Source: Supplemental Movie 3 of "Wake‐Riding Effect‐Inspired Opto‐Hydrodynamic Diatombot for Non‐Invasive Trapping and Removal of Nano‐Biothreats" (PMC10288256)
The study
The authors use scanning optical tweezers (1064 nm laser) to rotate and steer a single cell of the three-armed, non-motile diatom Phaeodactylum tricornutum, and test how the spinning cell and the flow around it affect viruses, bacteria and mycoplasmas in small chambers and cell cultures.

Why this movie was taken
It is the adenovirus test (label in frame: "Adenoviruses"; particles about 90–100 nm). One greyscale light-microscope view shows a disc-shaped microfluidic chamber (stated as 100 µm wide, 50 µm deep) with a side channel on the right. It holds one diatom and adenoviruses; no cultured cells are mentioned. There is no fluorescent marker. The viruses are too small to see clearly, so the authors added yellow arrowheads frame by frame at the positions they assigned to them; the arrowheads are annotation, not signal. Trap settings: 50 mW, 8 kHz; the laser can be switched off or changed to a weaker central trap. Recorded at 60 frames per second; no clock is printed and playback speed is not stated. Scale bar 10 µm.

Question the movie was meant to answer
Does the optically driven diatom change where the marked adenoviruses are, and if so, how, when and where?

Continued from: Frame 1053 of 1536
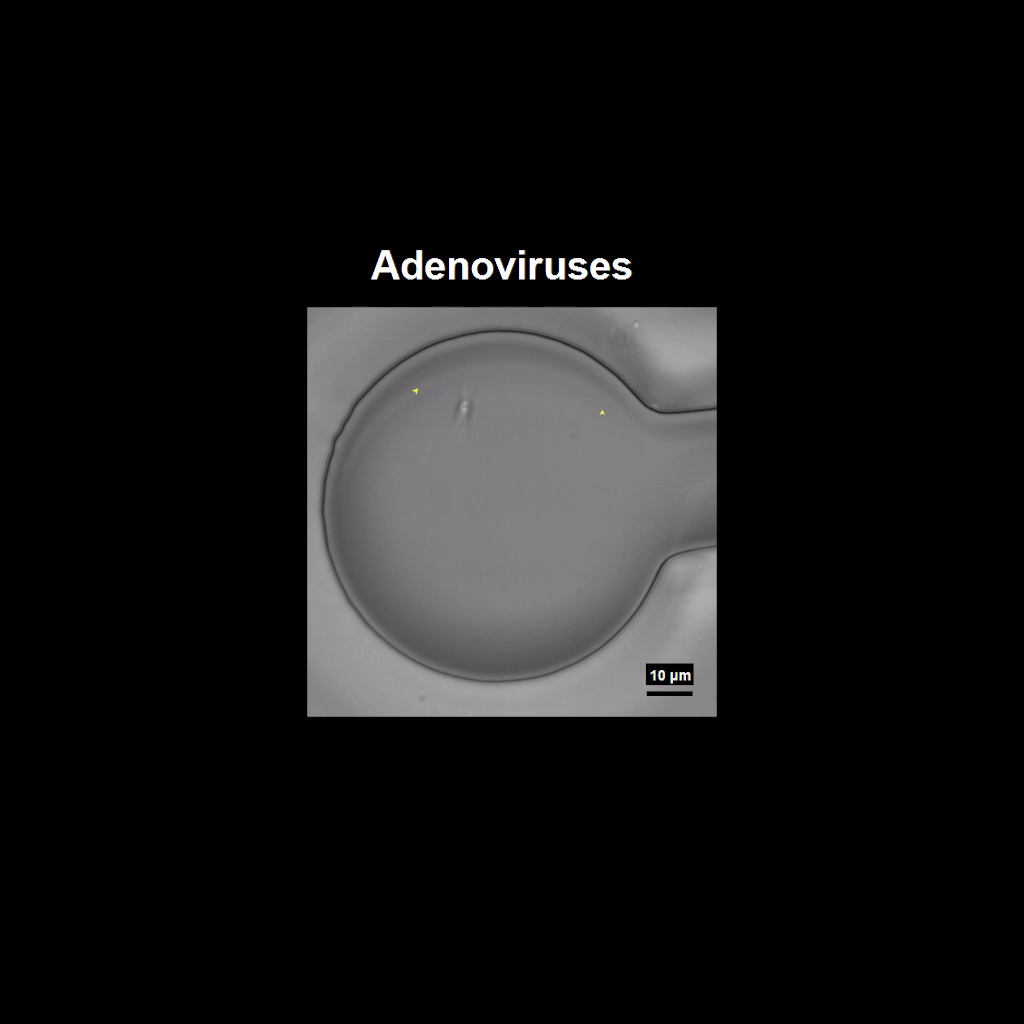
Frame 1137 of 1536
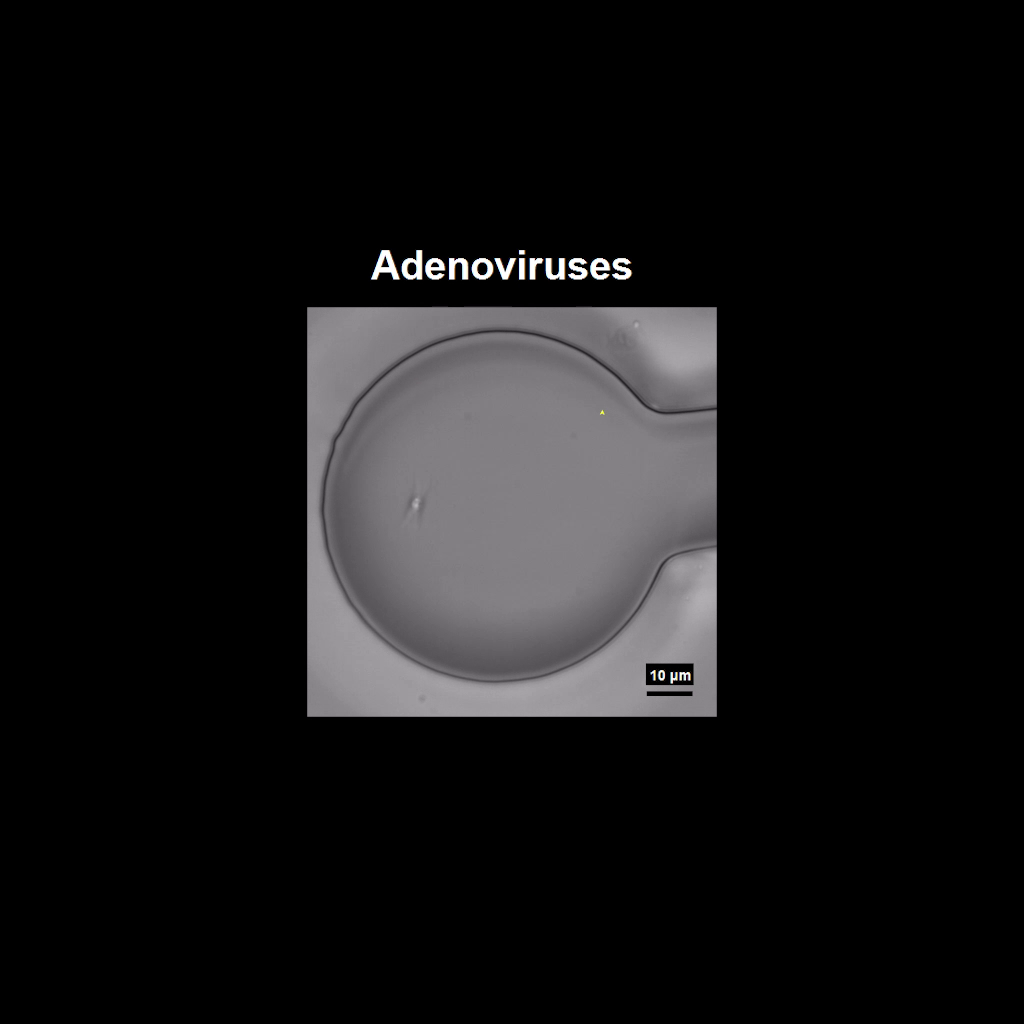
The circling diatom closes on the upper-wall adenovirus again, and this time the virus is lost, leaving one marked in the chamber. The trap moves the loop toward the far wall, after the capsid it had displaced. For about two turns the marker holds still; then it shifts about 3 µm inward, ending about 8 µm from the cell. By the next look the marker is gone and the cell is within about 3–4 µm of where it had been. This is one of the closest approaches at a loss, and it fits capture as the cell sweeps over or beside the particle. An earlier push may have preceded it.

No contact or attachment is visible, and lost focus remains possible. The marker does not return on later turns, even though the cell passes close to its last position again.

The cell makes about seven anticlockwise turns in all, and the loop then moves down the far-wall side. Its axis only tilts. The channel-mouth marker holds still and the cell never comes nearer than about 26 µm, so that virus is not tested.

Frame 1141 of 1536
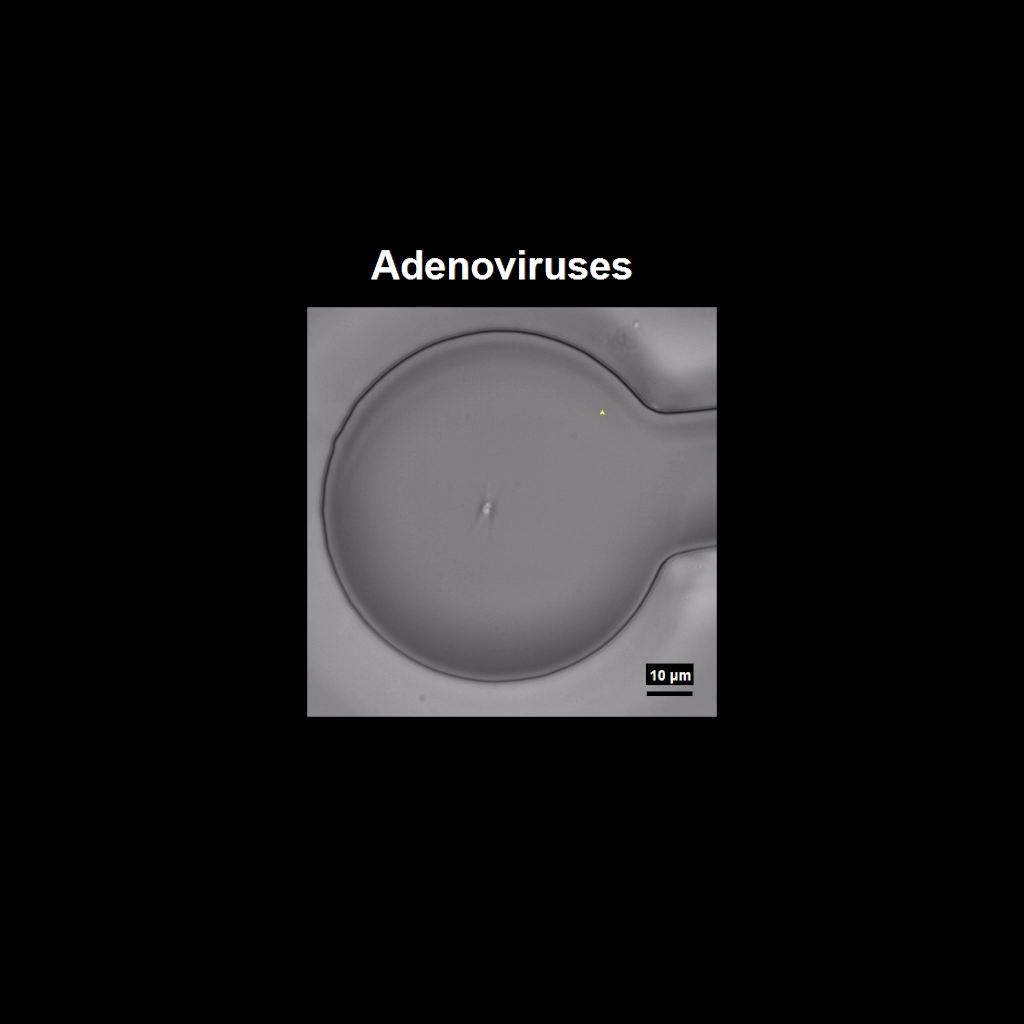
The diatom passes along the lower side of its loop, about a quarter turn, and the last marked adenovirus stays where it was. The cell covers about 15–16 µm toward the channel side in these few frames, in the same anticlockwise sense as before, while the loop's centre moves only about 1 µm. The long axis keeps the same tilt. So this is the ordinary circuit carrying the cell across, not a separate relocation.

The pass narrows the gap to the remaining virus from about 45 to 33 µm, still several cell lengths away. The marker's stillness therefore says little about capture: flow from the cell should be weak there, and over so few frames the annotation may simply not have been updated. No marker reappears in the region the cell has left, so the earlier losses are not reversed, although capsids out of focus would go unmarked.

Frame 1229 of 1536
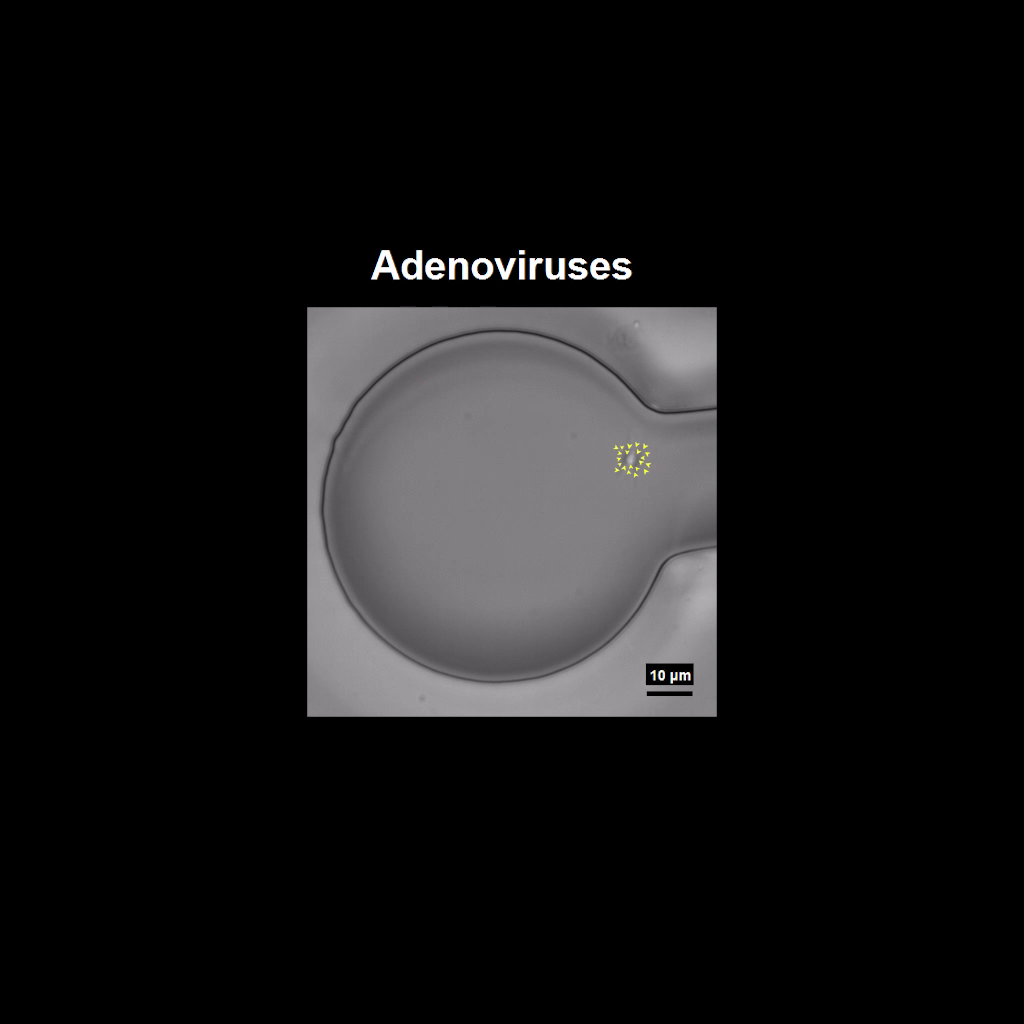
The diatom has stopped circling, and the authors now mark 21 adenoviruses packed around it, within roughly 5 µm of the cell body. Before that it made about seven more anticlockwise turns while the trap moved the loop nearly 40 µm, from the far-wall side of the centre to the channel mouth. The last dispersed virus lost its marker as the cell closed from about 20 to 13 µm. For the next twenty or so frames no virus is marked anywhere; then the cell halts and the whole cluster appears at once.

The cluster's size is close to the initial twenty, so the authors evidently take the lost capsids to have been gathered and carried unmarked with the cell. I was wrong to treat the absence of markers around it as evidence against gathering. Flow from the circling, optical force or loose adhesion could have done it, but the match in number is annotation, the capsids remain unresolved, and their arrival is not shown.

With circling stopped, its flow should stop too, so any further hold would need the laser, adhesion or a spin too small to see. The cell body looks blurred, with arms partly hidden by markers, and focus shifts slightly as it parks, so the blur is not evidence of spin.

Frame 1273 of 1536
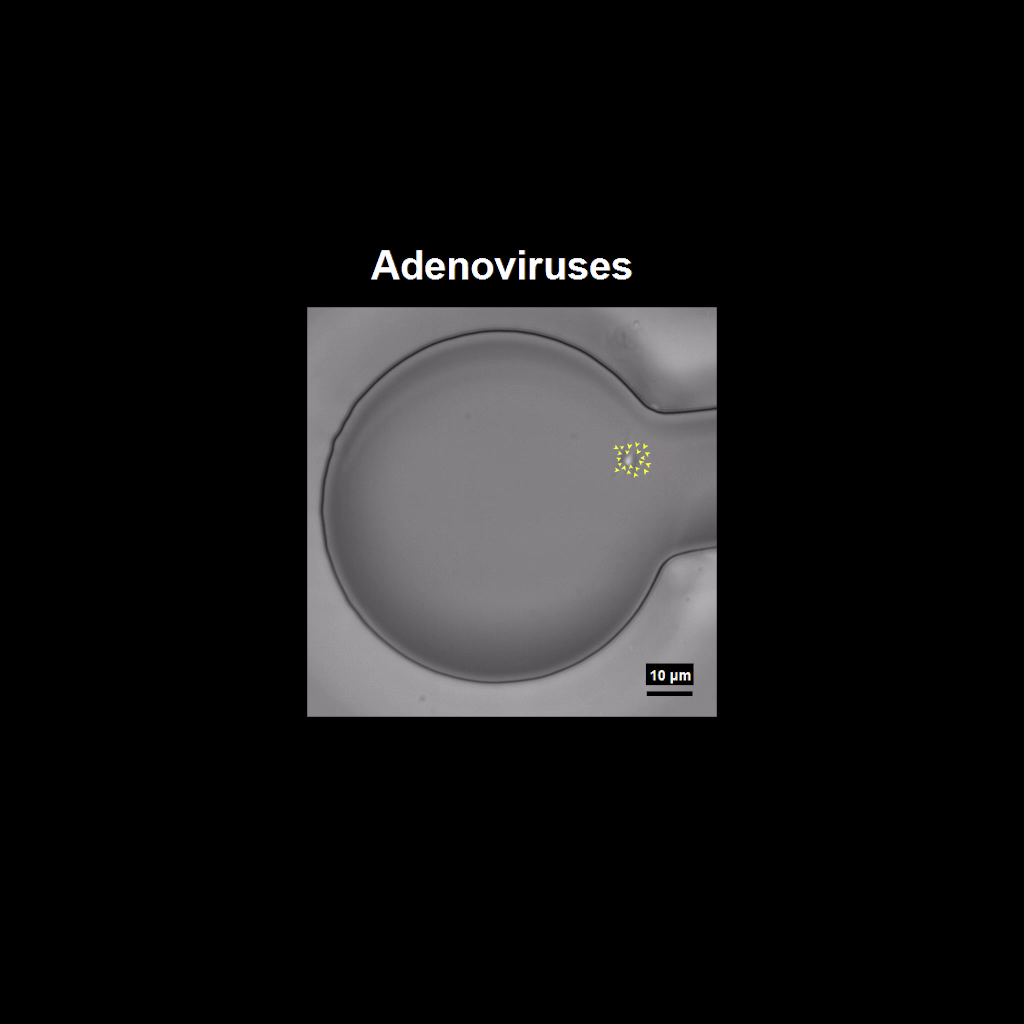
The diatom stays parked at the channel mouth with the gathered adenoviruses still marked around it. The cell body drifts by only about half a micrometre, and the circling has not resumed. So small a wobble would suit a weaker central trap, or a free cell jiggling by Brownian motion, so holding and release still cannot be told apart. A spin of the cell on the spot cannot be excluded either, since its arms are partly covered and blurred.

All 21 markers keep exactly the same positions. Free capsids this small should wander a few micrometres within about a second, so a cluster that truly stayed this tight would need optical force, adhesion or some unseen local flow to hold it; the stirring of the loop is no longer there to do so. However, the markers do not jiggle at all. They are probably a static annotation here, so this interval shows no visible dispersal but cannot show what, if anything, is holding the viruses.

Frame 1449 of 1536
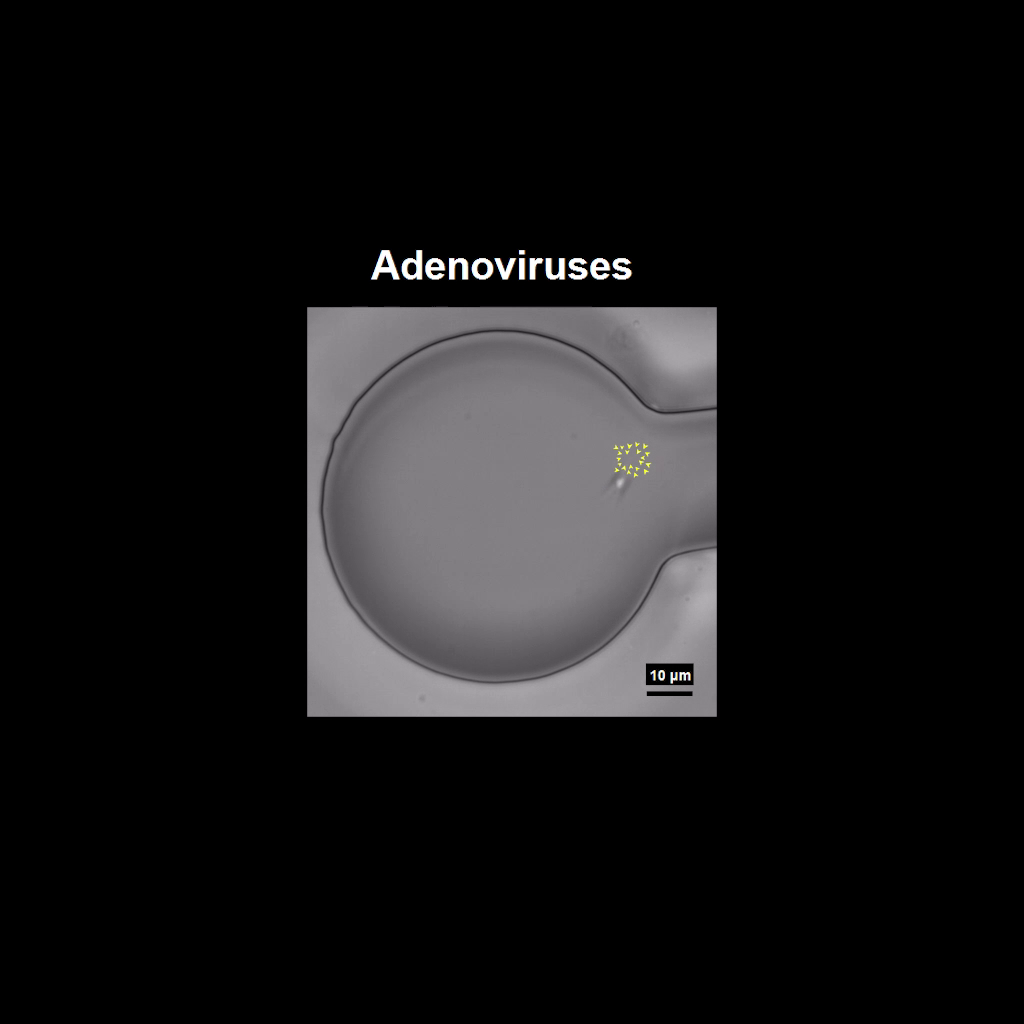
The diatom leaves the gathered adenoviruses behind, at least as the authors mark them. After remaining parked at the channel mouth with under 1 µm of jitter, the cell abruptly moves about 5 µm away from the channel mouth, toward the lower chamber. All 21 markers stay put around the vacated spot. Long confinement followed by a sudden exit suggests a trap held the cell and was then moved or changed, rather than free Brownian jiggling, although release into drifting fluid remains possible. The cell goes straight, without the circling it showed before.

The arms, indistinct while parked among the markers, are visible again. The parked cell may have been spinning, tipped along the beam or out of focus, so rotation on the spot remains unproven.

Viruses firmly attached to the cell should have travelled with it, so flow or optical force would explain the gathering better than adhesion. However, markers this motionless probably have not been updated: released capsids should spread within seconds. Deposition and a frozen annotation therefore look alike here.

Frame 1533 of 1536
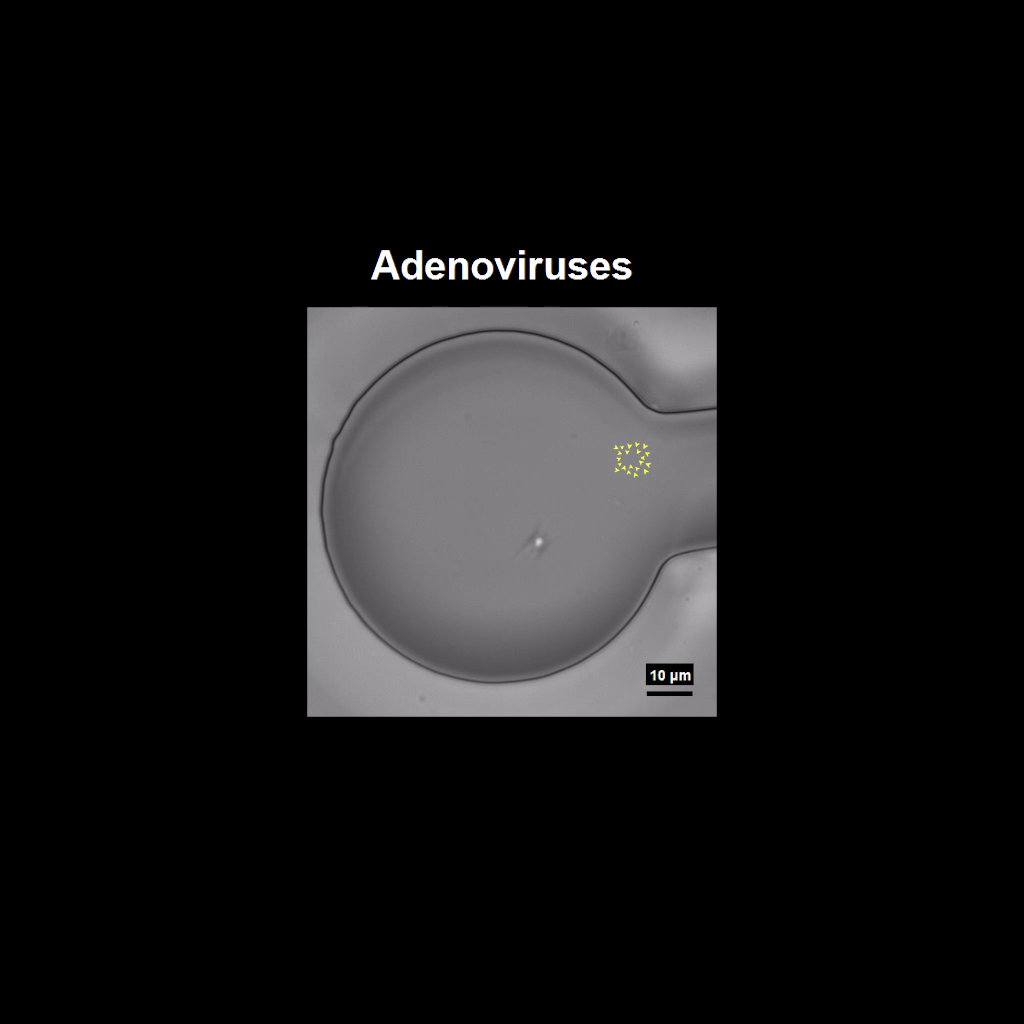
The trap carries the diatom away from the gathered adenoviruses and sets it down as a bare cell, at least by the authors' markers. The cell covers about 22 µm toward the lower chamber in one straight move lasting about a dozen frames, then stays within about 1 µm of its new place. That sudden start and stop fits steering and argues against my earlier alternative of release into drifting fluid. Once parked, it could be held or free, since a cell this size diffuses slowly. Its arms stay visible and its tilt steady, so parking alone does not explain the blur at the channel mouth; tipping, defocus or spin there all remain possible.

All 21 markers remain about 27 µm behind. Taken literally, this means collection and delivery without firm adhesion. But unheld capsids should disperse, and late in the interval faint bright specks flicker into view about 10 µm from the cluster centre, on the side the cell left by, with no marker on them. They could be released, possibly clumped, material or debris. In the sister bacterial movie, too, visible rods lie outside the unmoving drop-off markers. So the markers probably record the drop-off site rather than current positions. The movie supports gathering and transport, but leaves the holding force and the viruses' fate unresolved.

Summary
A diatom that cannot swim is carried by the scanned laser through fluid holding drifting adenoviruses. From 125 to about 1225 it circles almost without pause: about 95 anticlockwise turns at a radius near 8 µm, one per 11–12 frames, with its long axis nearly fixed. A sister movie with a printed clock shows a similar loop taking about 0.18 s, so the rate here is probably near five turns per second. The trap meanwhile moves the loop itself around the chamber, more than twice.

At 125, 20 marked viruses are dispersed. Markers fall to 14 by 253, 7 by 505, 3 by 661 and 1 by 1137. The interior empties first, then the wall region. The last dispersed marker goes at about 1204 and none is shown until the cell stops at the channel mouth, when 21 appear at once within roughly 5 µm of it (1229). The cell leaves by 1449 and rests about 27 µm away at 1533, while the markers stay put. Gathering, transport and drop-off fit this sequence, probably driven by flow and optical force, but attachment was not resolved.

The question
Partly yes. The marked viruses change position in two ways linked to the driven cell. Those near the loop drift round it in the cell's own sense: within 20 µm of the loop centre 84 of 107 small shifts are anticlockwise, against about half beyond 30 µm. And markers disappear mainly beside the circuit: more than half of the losses lie within 15 µm of its centre, where few markers are found at any time. The clearest encounters end at about 640, 679 and 1078. The swirl shows no net inward pull, so it may deliver capsids to the cell's path but does not by itself explain holding them. How they are held is not shown: no capsid is resolved on the cell, some markers vanish or appear far away, at least one probably vanished while a visible speck remained free, and the cluster is never seen forming. Every virus position is the authors' placement, so the swirl and losses are only as good as the annotation. There is no undriven cell or trap alone here, so flow, optical force, focus and annotation cannot be fully separated. Release is weakest, because the motionless markers cannot report current positions.

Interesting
1. Wall-region viruses are lost last, some after moving inward (661, 877). The circling loop reaches the wall less often, and diffusion into its path may limit clearance. Confidence is moderate for the order, low for the cause. Test: track fluorescent capsids in three dimensions while varying fluid viscosity and the path of the loop.

2. Viruses are swept round rather than drawn in. The swirl is best seen at 329–505, and the upper-wall virus is first carried ahead of the cell (1053) and then lost as the cell passes within 3–4 µm (1078). Capture may need the particle to lie in the cell's path, so loop radius and speed could matter more than strength of pull. Confidence is moderate for the swirl, low for the capture rule. Test: repeat with visible tracer beads, reversing the direction of circling; the swirl should reverse.

3. The driven motion is revolution about a point outside the cell, not visible turning on its axis; a sister movie labelled as the diatom's rotation shows the same circling. When the circling stops at 1229 its flow should stop, yet a cluster is drawn there, and late specks appear outside it unmarked (1533). Any hold while parked would need the laser or weak adhesion. Spin about the long axis is untested. Confidence is high for revolution, low for weak adhesion. Test: use high-speed imaging, then switch off the laser and follow labelled capsids; compare cells with altered surface coats.

